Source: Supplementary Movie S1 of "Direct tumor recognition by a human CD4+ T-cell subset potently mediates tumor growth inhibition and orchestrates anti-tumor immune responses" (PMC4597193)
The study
The authors study human T-cell clones specific for the tumor antigen NY-ESO-1, grown from vaccinated ovarian cancer patients. They test what a CD4+ helper clone called TR-CD4 ("tumor-recognizing") does to cancer cells and to CD8+ killer T cells (ESO-CD8) when no antigen-presenting cells are added.

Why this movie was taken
It follows live the contacts between the three cell types in one culture. SK-MEL-37 (SK37) human melanoma cells, which express NY-ESO-1, are blue; by the movie legend ESO-CD8 are red and TR-CD4 green. The dyes only mark cell identity and do not report activity or death. The methods list the green dye PKH67 for CD8 and the red dye PKH26 for CD4, the reverse of the legend, so which T cell is red or green is not certain. Single panel, live fluorescence imaging; imaging began 4 h into co-culture, one picture every 5 min for 16 h. The scale bar is probably 100 µm with 20 µm divisions; its printed label is garbled.

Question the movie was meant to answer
How does each type of T cell move and make contact with the cancer cells over time, and what happens to the cancer cells?

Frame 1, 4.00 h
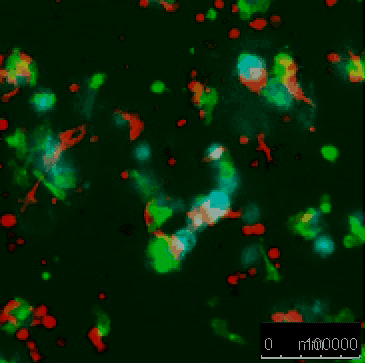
Three human cell types share this culture: SK37 melanoma cells expressing NY-ESO-1, ESO-CD8 killer T cells and TR-CD4 helpers. I name the T cells by the movie legend, though the methods list their dyes the other way round. CD8+ T cells generally read antigen peptides on MHC class I and kill through a tight synapse, delivering perforin and granzymes. CD4+ cells read MHC class II, and usually help CD8 cells through an antigen-presenting cell. With none added, the experiment asks whether TR-CD4 can engage the tumor directly and help killers on the same target.

Four hours in, the T cells have already found the melanoma cells. Mixed clusters are scattered across the culture, and in the central chain both T-cell types lie against or over melanoma cells, so three-way contact is plausible; overlap in projection cannot prove a synapse. Some ESO-CD8 cells are stretched or branched, as crawling or adhering T cells often are, while many remain small, round and unattached. TR-CD4 label sits mostly in clusters, some patches too broad for one T cell, probably grouped cells or dye passed to melanoma cells. Several melanoma cells are rounded, but without earlier frames or a death marker, this could be loose attachment or early injury.

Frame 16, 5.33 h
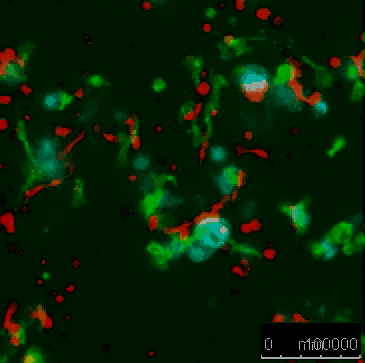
ESO-CD8 contact now coincides with the collapse of a melanoma margin. Beside the capped melanoma cell near the top, a thin, faint strip of tumor cell draws in within about 5 minutes, from 4.62 to 4.71 h, into a bright body roughly 11 µm across. A slender ESO-CD8 process already pointed at its end; the killer then rounds up against it and stays. The neighboring capped cell does not brighten with it, so refocusing is unlikely. Early injury fits, but simple retraction of a spread cell would look similar.

Other contacts also last: ESO-CD8 stays capped on the rounded melanoma cell throughout. T cells that recognise antigen typically stop and hold on, so this may be a synapse, though adhesion alone could do it.

TR-CD4 cells are visibly crawling over and between tumor cells: several turn long and thin, and the broad TR-CD4 mass at the lower end of the central chain has thinned and broken up, favouring grouped T cells over dyed melanoma there. A slender ESO-CD8 cell reaches the upper central melanoma cell, where both T-cell signals lie side by side.

The central melanoma cells have gathered into a rounded, lobed group with dim patches inside, possibly overlapping cells or early blebbing. They keep their label, and no clear lysis is visible.

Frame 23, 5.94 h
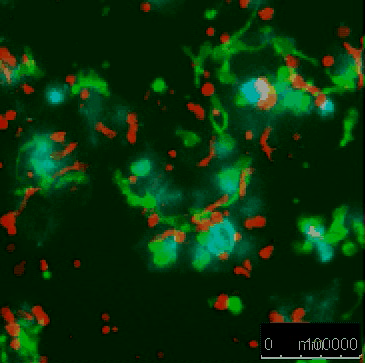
TR-CD4 cells are now the more exploratory partner, repeatedly remodelling and searching the tumor surface. Beside the rounded melanoma cell near the top, they spread into long, branched processes. Others run through the central chain, and by 5.86 h one lies along the gap between its upper and lower melanoma cells. A lone TR-CD4 cell alternates between compact, stretched and forked shapes with little net travel, as amoeboid T cells probing for contacts often do.

ESO-CD8 behaves more locally. The cap on the rounded melanoma cell slides from its underside to its flank without letting go, so this contact is durable but not fixed. The slender ESO-CD8 link in the central chain has separated, so it was probably two neighbouring cells rather than continuous processes.

TR-CD4 signal now covers the dim melanoma cell beside the capped one, through a T cell spreading over it or membrane-dye transfer. Melanoma label persists and no lysis is evident, so engagement is outpacing any visible killing.

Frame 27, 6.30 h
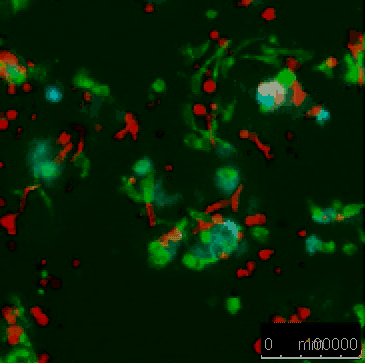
TR-CD4 cells keep making brief passes over the tumor surface while an ESO-CD8 contact deepens. The TR-CD4 signal covering the dim melanoma cell beside the capped one is largely gone by 6.03 h, leaving only faint melanoma label, so it was mostly a T cell spread over the tumor rather than transferred dye. In the central chain, TR-CD4 cells draw out into a long strand that curves around the upper melanoma cell toward the lower group, then retracts or breaks up by 6.30 h.

ESO-CD8 overlap meanwhile expands across much of the capped melanoma cell, consistent with spreading after recognition, though a cell rolling over its target or dye transfer would look similar. Two slender ESO-CD8 cells stay between the central melanoma cells.

In the cluster to their right, two melanoma bodies that were already distinct in the earlier frames draw apart again, each touched by TR-CD4, with ESO-CD8 still on the upper one. They are therefore probably two loosely attached cells being pulled about by crawling T cells, not one cell breaking up.

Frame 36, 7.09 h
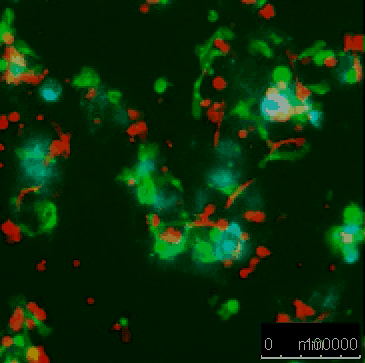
TR-CD4 cells now patrol the tumor surface and draw partners together. Around the upper central melanoma cell, TR-CD4 label shifts from covering it to a thin arc along its side, then to its underside, where it meets a slender ESO-CD8 cell that has held its place. Long TR-CD4 processes near the capped melanoma cell sweep into arcs and a brief loop, then break up and re-form. From about 7 h, one reaches below that target and comes to lie alongside a crawling ESO-CD8 cell, so the helpers also meet killers off the tumor. Close contact could allow local cytokine help, but this movie cannot show signalling.

ESO-CD8 still holds the capped cell, its overlap now curving around a bright melanoma center and reaching toward the small neighboring melanoma cell, consistent with persistent engagement.

In the right-hand cluster, the two melanoma bodies come back together with TR-CD4 around them and ESO-CD8 between, another sign of T-cell-driven movement. No clear lysis is visible.

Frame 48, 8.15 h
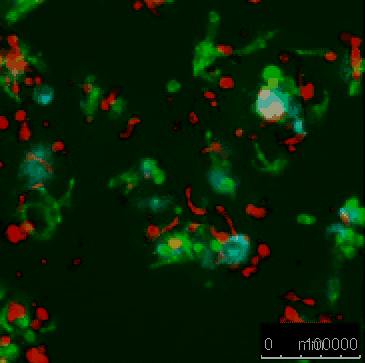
Both T-cell types now hold the same melanoma target while other T cells keep circulating. On the capped melanoma cell, ESO-CD8 overlap fluctuates but still covers much of the bright body, and a rounded TR-CD4 cell, close to this target since the start, stays against its upper side. My picture of TR-CD4 as the roaming partner was therefore too simple: some helpers hold on too, possibly by recognising MHC class II on the tumor, though adhesion alone could do this. A second lasting three-way contact forms on the lower left central melanoma cell: by 7.45 h a rounded ESO-CD8 cell there lies within TR-CD4 label and stays so. Other TR-CD4 cells gather above the capped target around 7.6–7.8 h, then disperse as thin crawling cells.

The helper–killer pairing below the capped target was brief: TR-CD4 leaves by 7.45 h, and the ESO-CD8 cell shortens and ends beside the small neighboring melanoma cell. In the central chain, slender ESO-CD8 is drawn down to the lower melanoma group, while TR-CD4 spreads over the upper cell, then sits compactly on its underside. ESO-CD8 also crawls across the large left-hand melanoma cell.

These engaged targets keep their label, with no clear lysis.

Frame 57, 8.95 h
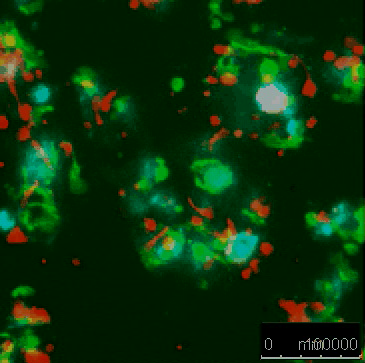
TR-CD4 cells are now searching the tumor as a crowd and in places wrapping it. Above the upper central melanoma cell, they arrive by 8.60 h as a broad, branched group, overlapping an ESO-CD8 cell there, then thin into strands. By 8.95 h TR-CD4 label encircles that melanoma cell, while ESO-CD8 remains just above it. Such wide contact could expose more MHC class II to the helper, but whether it will last is unclear.

On the capped melanoma cell, ESO-CD8 overlap now fills nearly the whole bright body, with the rounded TR-CD4 cell still attached. Continued spreading or dye transfer could explain this. Around it, other TR-CD4 cells repeatedly trace wide arcs, and ESO-CD8 cells line part of a faint melanoma-label halo. They may be following the margin of a thin, flattened melanoma cell, though out-of-focus glow could produce the halo. One TR-CD4 cell ends cupped beneath the small neighboring melanoma cell.

Melanoma label persists, and no lysis is evident.

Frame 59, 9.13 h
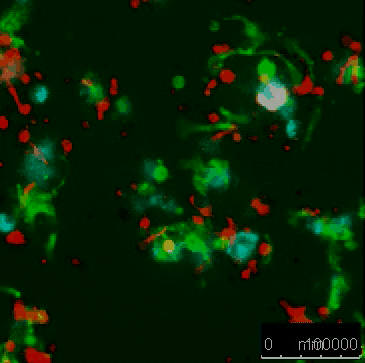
TR-CD4 cells keep contacts brief and move between partners within minutes, while ESO-CD8 stays largely anchored. The encirclement of the upper central melanoma cell does not last: TR-CD4 label covers the tumor cell by 9.04 h, then breaks into patches. The helper cupped beneath the small melanoma cell has left, and stretched TR-CD4 cells now lie beside a slender ESO-CD8 cell below the capped target. Another helper appears to leave an ESO-CD8 pair, elongate, and curve around the single ESO-CD8 cell beside the lower right melanoma cell. It covers roughly 30 µm in about 10 minutes, a typical T-cell crawling speed.

On the capped melanoma cell, the rounded helper remains, but a gap opens in the ESO-CD8 overlap, favouring a shifting T cell over stable dye transfer. The faint halo fades along with haze throughout the field, so it was probably largely out-of-focus glow, although TR-CD4 arcs persist there. No clear lysis is visible.

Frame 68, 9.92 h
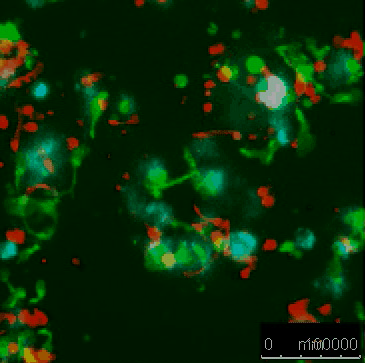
TR-CD4 cells keep circulating between tumor cells and killers, with visits usually lasting minutes. From 9.3 h, helpers stretch away from the upper central melanoma cell. One curls against the free ESO-CD8 pair around 9.5–9.7 h, then thins and leaves, while the pair stays compact. By 9.92 h a thin TR-CD4 process spans the gap from the upper central melanoma cell to its left-hand neighbour, probably one crawling cell touching both.

On the capped melanoma cell, ESO-CD8 remains broadly overlapped, but the rounded helper has shifted outward, with ESO-CD8 signal now between them. The contact I described as held may therefore be loosening. The faint halo also returns in the same place, so a thin, flattened melanoma cell is more plausible than my last note allowed, although haze returns elsewhere too.

The right-hand melanoma bodies separate again, each still labelled, favouring two loosely attached cells over fragmentation. No lysis is evident.

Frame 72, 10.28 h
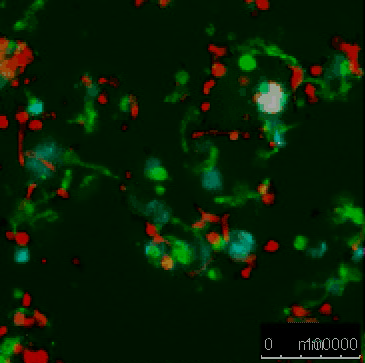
TR-CD4 cells now shuttle between tumor cells and killers around the small melanoma cell. Several gather beneath it by 10.10 h; one stretches toward the free ESO-CD8 pair by 10.19 h, and at 10.28 h TR-CD4 label overlaps the pair's upper cell. The bridge between the central melanoma cells is gone by 10.01 h, but a compact helper stays on the left-hand one, so brief and lasting contacts coexist.

ESO-CD8 still covers most of the capped melanoma cell. The rounded helper has come clear of that target yet stays round, so its position there no longer supports lasting contact. Beside it, an ESO-CD8 cell bends into a crescent, in line with a TR-CD4 arc even as the halo fades, perhaps because both follow the edge of a flattened tumor cell.

The small right-hand melanoma cell beside a now-rounded TR-CD4 cell becomes dimmer and irregular. This could be early injury, but dimming elsewhere makes focus change plausible; lysis is not shown.

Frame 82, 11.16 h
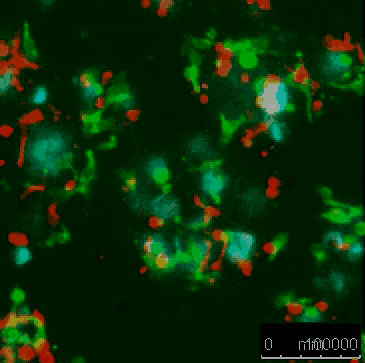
TR-CD4 cells now work over the large left-hand melanoma cell in a passing wave, and the ESO-CD8 cell lying across it departs. Helper label reaches over this target by 10.45 h, covers different parts of it through 10.90 h, then mostly clears. The ESO-CD8 cell moves to its lower edge and off by 10.54 h, so that contact was probably crawling rather than a stable synapse. Below the target, TR-CD4 briefly surrounds an ESO-CD8 cell around 10.98 h, another short helper–killer meeting. Lasting contact also continues: the compact helper stays on the left-hand central melanoma cell throughout.

On the capped cell, ESO-CD8 overlap draws back from one flank, exposing melanoma label. This again favours a shifting T cell over dye transfer, and shows that the target keeps its label after hours of contact.

The right-hand melanoma bodies come together again with ESO-CD8 between them, and the one I thought possibly injured is brighter, favouring focus or shape change. No lysis is clear.

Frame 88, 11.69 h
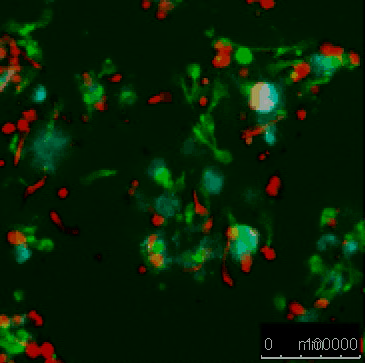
TR-CD4 cells shift from one tumor target to the next as a loose group, so much of their contact is sequential. At the upper central melanoma cell, helpers hold its top through 11.43 h, then draw into long parallel strands reaching away from it; by 11.69 h they sit above it and its surface is almost bare. The cell stays rounded and labelled after this repeated handling, so helper contact alone has caused no visible rupture. Another group spreads around the dim melanoma cell below the right-hand bodies by 11.60 h.

On the capped target, ESO-CD8 overlap persists with one flank still exposed. A TR-CD4 process bridges this target and the ESO-CD8 cell beside it around 11.25–11.34 h, then is lost by 11.51 h. Three-way contact also forms at the small lower left melanoma cell, where helpers join an ESO-CD8 cell already capping it.

At the lower right central melanoma cell, a slender ESO-CD8 cell slides downward past its edge while others remain attached. No lysis is clear.

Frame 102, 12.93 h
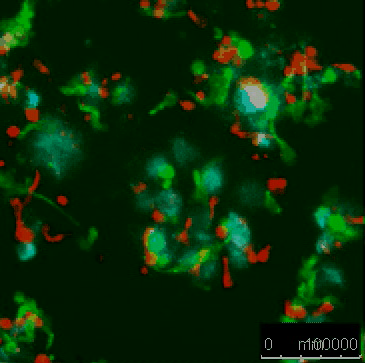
The melanoma cell flanking the capped one now breaks up under T-cell contact, the strongest sign of killing so far. Both T-cell types are on it from the start; TR-CD4 spreads widely over it by 12.31 h, and a single rounded body is still clear at 12.57 h. At 12.75 h its label is split into two pieces, and by 12.84–12.93 h only weak scattered specks remain, with ESO-CD8 gathered beside them. Its brightest label falls by about half between 12.66 and 12.84 h while the large left-hand melanoma cell does not dim, so focus or display brightness alone does not explain the loss. This fits disintegration after joint attack, probably with ESO-CD8 delivering the lethal hit; division, detachment or T cells hiding the pieces remain possible.

On the capped cell, the ESO-CD8 overlap shifts toward the top, exposing label below. From about 12.5 h TR-CD4 cells reach its opposite flank and wrap it, renewing three-way contact. ESO-CD8 also now overlaps the small melanoma cell beneath.

In the central chain, helpers return to the upper melanoma cell by 12.13 h, and the compact helper stays on its left-hand neighbour. These tumor cells remain labelled, so any killing is local and uneven.

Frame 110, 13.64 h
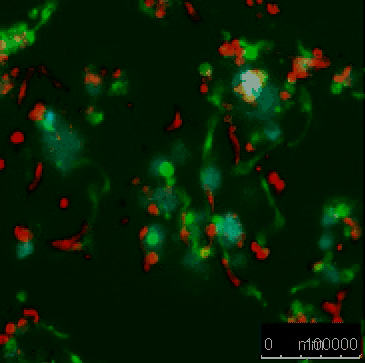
The melanoma cell that broke up beside the capped one does not come back whole; two smaller compact melanoma bodies take its place. From 13.10 h one sits among the clustered ESO-CD8 cells and the other lies beside a rounded TR-CD4 cell with ESO-CD8 on it, about 40 µm apart by 13.46 h. They could be remnants carried apart by T cells, which supports killing; two daughters of a dividing cell or newly exposed neighbours are less likely but not excluded, because no marker reports death.

TR-CD4 cells return to fast searching. At 13.28 h a branched helper network briefly links the small melanoma cell with the upper central one. Another helper passes the free ESO-CD8 pair from 13.37 h, stretches alongside and moves beyond it, leaving the pair in place. ESO-CD8 leaves the small melanoma cell after 13.02 h, so that overlap was a short visit.

The capped target keeps broad ESO-CD8 overlap and its label. The dim label beside it persists with a defined edge, favouring a flattened melanoma cell over glow.

On the left, a small melanoma body moves onto the large cell with an ESO-CD8 cell attached, perhaps pulled by it. The compact helper persists on its central target.

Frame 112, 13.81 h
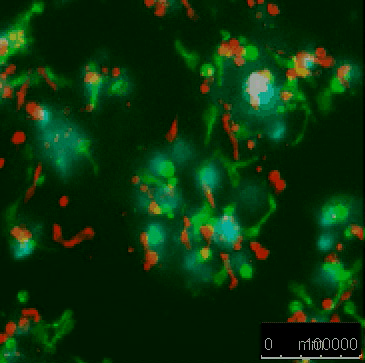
TR-CD4 cells keep reshaping and bringing their tips onto tumor cells. The long helper to the right of the central chain bends by 13.72 h, and by 13.81 h its lower end reaches the flank of the lower right melanoma cell. Another helper below that cell, probably the same one throughout, pulls in from a stretched form and rounds up beside a dim melanoma cell and a slender ESO-CD8 cell. Such rounding could mean stopping on recognition or just a pause between crawling steps.

ESO-CD8 still holds the underside of the upper central melanoma cell, and overlap persists on the capped target with its lower flank exposed and labelled.

The two compact melanoma bodies left where the flanking cell broke up stay small and separate. They look brighter at 13.81 h only because the whole image brightens, not because a hidden intact cell returns, so the loss of that cell stands; whether it died is still not reported directly.

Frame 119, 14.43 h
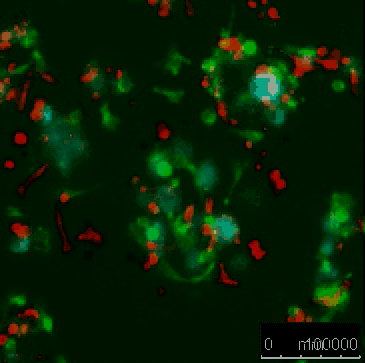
TR-CD4 cells now gather around the flattened melanoma cell beside the capped target. Helper label joins into a long arc beneath it by 14.17 h, while a slender ESO-CD8 cell lies along its other flank from 14.08 h. Both T-cell types are probably following the tumor cell's edge. On the capped target itself, ESO-CD8 overlap recedes to one side and the top, exposing strongly labelled melanoma that shows no visible rupture after hours of contact.

In the central chain, the slender ESO-CD8 cell lets go of the upper melanoma cell and ends nearer the lower group, so that long contact was not permanent. TR-CD4 wraps the upper cell around 14 h, then strands link it to its left-hand neighbour.

Away from the tumor, a U-shaped ESO-CD8 structure separates into two motile cells, and a long helper retracts against a round ESO-CD8 cell.

The compact melanoma body among ESO-CD8 cells right of the capped target stays compact at 14.34 h and no whole cell re-forms around it. That supports break-up of the flanking cell, though killing is not proven.

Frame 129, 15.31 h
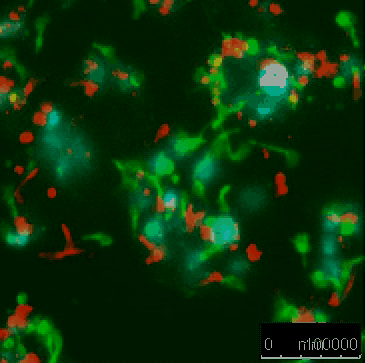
A melanoma cell in the central chain now collapses under T-cell contact. Until 14.96 h it is a broad, dim, grainy cell roughly 22–25 µm across, with ESO-CD8 on its flank and TR-CD4 label overlapping that contact from 14.70 h. By 15.14–15.31 h its label has drawn into a bright body about 14–15 µm wide with ESO-CD8 against it. It nearly doubles in brightness relative to its lower left neighbour, which stays the same, so refocusing is unlikely. Abrupt shrinkage is what apoptosis after attack would look like; rounding up of a living cell cannot be excluded without a death marker.

TR-CD4 cells meanwhile stream between two tumor targets. They gather from 14.70 h around the rounded helper below the flattened melanoma cell, then twist downward, and by 15.31 h branched helpers nearly bridge that cell and the upper central one, probably several crawling cells in brief contact. Others sweep around the lower central group, and a few visit the free ESO-CD8 pair, which stays together.

On the capped target, ESO-CD8 overlap again appears to fill most of the body, though saturation may exaggerate it. Melanoma label beneath spreads into a broader, irregular shape, from either tumor-cell movement or injury.

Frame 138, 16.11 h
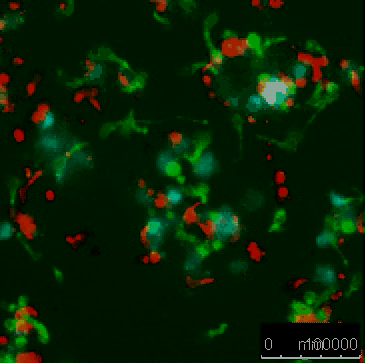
TR-CD4 cells break their near-bridge between two tumor targets by crawling apart. As one helper moves off, it stays tethered to the edge of the flattened melanoma cell by a thread up to roughly 50 µm long. The thread has come free by about 15.85 h and trails behind a helper heading left, probably an adhesive rear tail that releases late. The compact helper stays on the left-hand central melanoma cell, so lasting contact persists amid this traffic.

On the capped target, TR-CD4 joins ESO-CD8 from 15.67 h and reaches several flanks by 16.11 h as the tumor cell shifts downward and its outline becomes irregular. Melanoma label beneath resolves into smaller bodies. Blebbing or fragmentation is possible, but reduced haze could also reveal separate cells.

In the central chain, the collapsed melanoma body stays compact and bright with ESO-CD8 beside it, so its shrinkage is lasting; it keeps its dye, which does not show that it is alive. The round lower right melanoma cell, with ESO-CD8 patches around its rim and TR-CD4 attached, starts to lose brightness from about 15.9 h, a possible first sign of injury. ESO-CD8 separates from the small lower left melanoma cell, which remains labelled.

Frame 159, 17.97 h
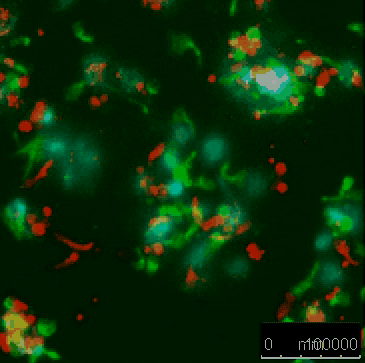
The lower right central melanoma cell now loses its form and label while both T-cell types hold it. It was bright and round; by 16.46 h it is irregular with a process, and by 17.97 h it is a dim, uneven patch with ESO-CD8 and TR-CD4 packed around it. Its total label falls by roughly a third to a half relative to the collapsed body and the lower left cell, so a change in image brightness is not the cause. Slow killing with membrane loss fits; a cell re-spreading, or T cells covering it, could also dim it.

Around the capped target, cells gather into a tighter cluster. TR-CD4 and ESO-CD8 line the margin of the flattened melanoma cell at 16.38 h, and that ring narrows as the capped target shifts toward it, perhaps because the flattened cell retracts or crawling T cells pull the targets together. ESO-CD8 keeps one side of the capped target, while TR-CD4 builds into a broad crescent beneath it. A smaller melanoma body persists alongside, touched by ESO-CD8; it could be a neighbouring cell or a fragment.

The rounded helper stays against the ESO-CD8 cluster above, so helper–killer contact can also last. In the lower left cluster the two T-cell labels increasingly overlap, from crowding or dye exchange. The upper central melanoma cell is nearly bare, round and labelled.

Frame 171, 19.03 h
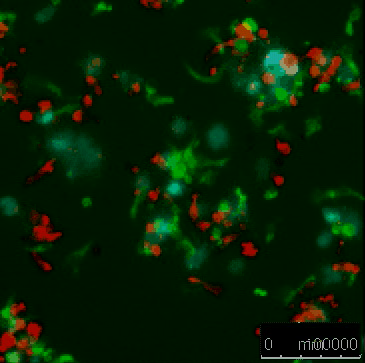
The long-engaged ESO-CD8 cells are regrouping on the capped target, not leaving it. Their overlap slides off the tumor cell's center after 17.97 h and ends as compact, rounded signal on one flank, leaving a large, brightly labelled melanoma surface exposed. The target itself begins to shift, by roughly 20 µm over the hour, out of the crowded cluster. Prolonged contact has therefore not visibly ruptured this cell. The smaller melanoma body alongside draws into a compact spot with ESO-CD8 signal over it; it could be a rounded neighbour or a fragment.

The lower right central melanoma cell does not recover: only a diffuse, speckled patch remains among T cells, while the nearby compact bodies stay bright. That favours lasting injury or spreading over a passing cover by T cells.

TR-CD4's crescent beneath the capped target breaks up and re-forms, ending as patches and compact cells. The helper on the left-hand central melanoma cell is compact again by 18.14 h, and others gather there from about 18.85 h into a broad branched group, so the earlier branching was probably passing helpers. The free ESO-CD8 pair slowly drifts apart; a helper slips between them at 18.50 h, but separation had already begun.

In the lower left cluster the two T-cell labels largely separate, favouring crowding over dye exchange.

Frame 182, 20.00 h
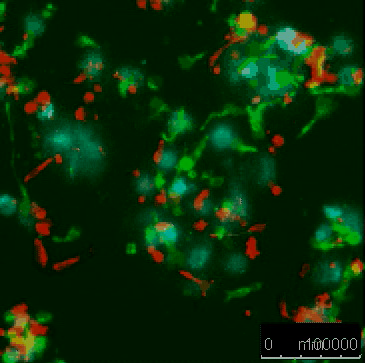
ESO-CD8 cells and the capped melanoma target now move as a unit. In about 20 minutes, from 19.03 to 19.38 h, the target travels roughly 20 µm farther from the flattened melanoma cell and docks against a neighbouring ESO-CD8 cluster, probably pulled or carried by attached T cells; it then stays beside that cluster. This reverses the tightening I described at 17.97 h. The irregular melanoma label beneath does not follow and stays spread under a dense TR-CD4 group, so it probably belongs to a separate cell rather than fragments of the capped one.

TR-CD4 cells still search quickly. One stretches by 19.20 h from the flattened cell to a dim melanoma cell, and by 19.65 h a curved helper spans the space between the separating ESO-CD8 pair. The crowd on the left-hand central target disperses, leaving the compact helper.

T-cell labels overlap more strongly in the lower left cluster and above the capped target; stacking, dye exchange or brightness could explain this.

After 16 hours the tumor cells have met different fates: many remain rounded and labelled, the lower right central cell persists only as a diffuse patch, and the body that collapsed stays compact. Some killing is likely, but it is not proven.

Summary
In this culture, TR-CD4 cells behave mainly as mobile scouts and ESO-CD8 cells as more local, adherent partners, though each type includes exceptions. At 4.00 h mixed clusters already existed. From about 5.3 h TR-CD4 cells stretched, branched and swept over tumor cells, usually for minutes; by 8.95 h they encircled the upper central melanoma cell, then dispersed. One compact helper stayed on the left-hand central target from about 8 h to the end. ESO-CD8 capped one melanoma cell throughout, sliding across it and exposing labelled surface at 11.16 and 14.43 h, while other killers crawled off targets or stayed apart. Three-way contacts recurred. TR-CD4 cells of this kind recognise NY-ESO-1 on tumor MHC class II (PMC4645228), but recognition was not measured here. Tumor fate was uneven: under T-cell contact a thin melanoma margin drew in at 4.71 h, a flanking cell broke up at 12.75–12.93 h, a central cell collapsed at about 15.1 h and another faded from 15.9 h. Many others stayed round and labelled at 20.00 h.

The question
The movie answers the question well for movement and contact, less so for tumor fate. TR-CD4 cells reshape and change partners quickly (8.95–9.13 and 14.70–15.85 h), while ESO-CD8 keeps a shifting hold on the capped target (4.00, 8.15, 11.16, 14.43 and 20.00 h). Both types share that target at 8.15 h. Because legend and methods disagree on dyes, these behaviours could belong to the opposite T cells. The image brightens and dims from frame to frame, but the changes at 12.75–12.93, 15.1 and 15.9–18 h were not shared by neighbouring tumor cells, so they are good candidates for killing. No marker reports death; division, rounding or re-spreading could imitate parts of it. Without T-cell-free, single-T-cell or antigen-negative controls here, help, specificity and killing cannot be established.

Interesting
First, targets in one culture differ sharply. The central cell shrank from about 22–25 to 14–15 µm in roughly 10–20 minutes and stayed compact, while the capped cell stayed round through 16 hours of ESO-CD8 contact. In other melanoma cultures killing usually needs several closely spaced hits from killer cells (PMC8410835), so accumulated hits may explain this; the capped cell could also resist, or be dead but still dyed. The size change is fairly certain, its cause is not. Caspase and membrane-permeability reporters with a degranulation marker, plus MHC class I blockade, would distinguish these.

Second, from 19.03 to 19.38 h the capped target moved roughly 20 µm with its ESO-CD8 cells and docked on a neighbouring T-cell cluster, after a similar shift in the previous hour. T cells may drag loosely attached tumor cells. The movement is clear; traction is a guess. Inhibiting T-cell myosin while tracking targets, with drift controls, would test it.

Third, one rounded TR-CD4 cell can be followed from 4.00 h: first beside an ESO-CD8 cell, then against the capped target until about 10 h, then touching an ESO-CD8 cluster from about 12 h, where a round body carries both labels at 20.00 h. This could be lasting direct help, membrane exchange, stacking, or an inert cell passively stuck. Contact is moderately certain; its function is unknown. Confocal imaging, a viability dye, cytokine-signalling reporters and CD40L or IL-2 blockade would help.

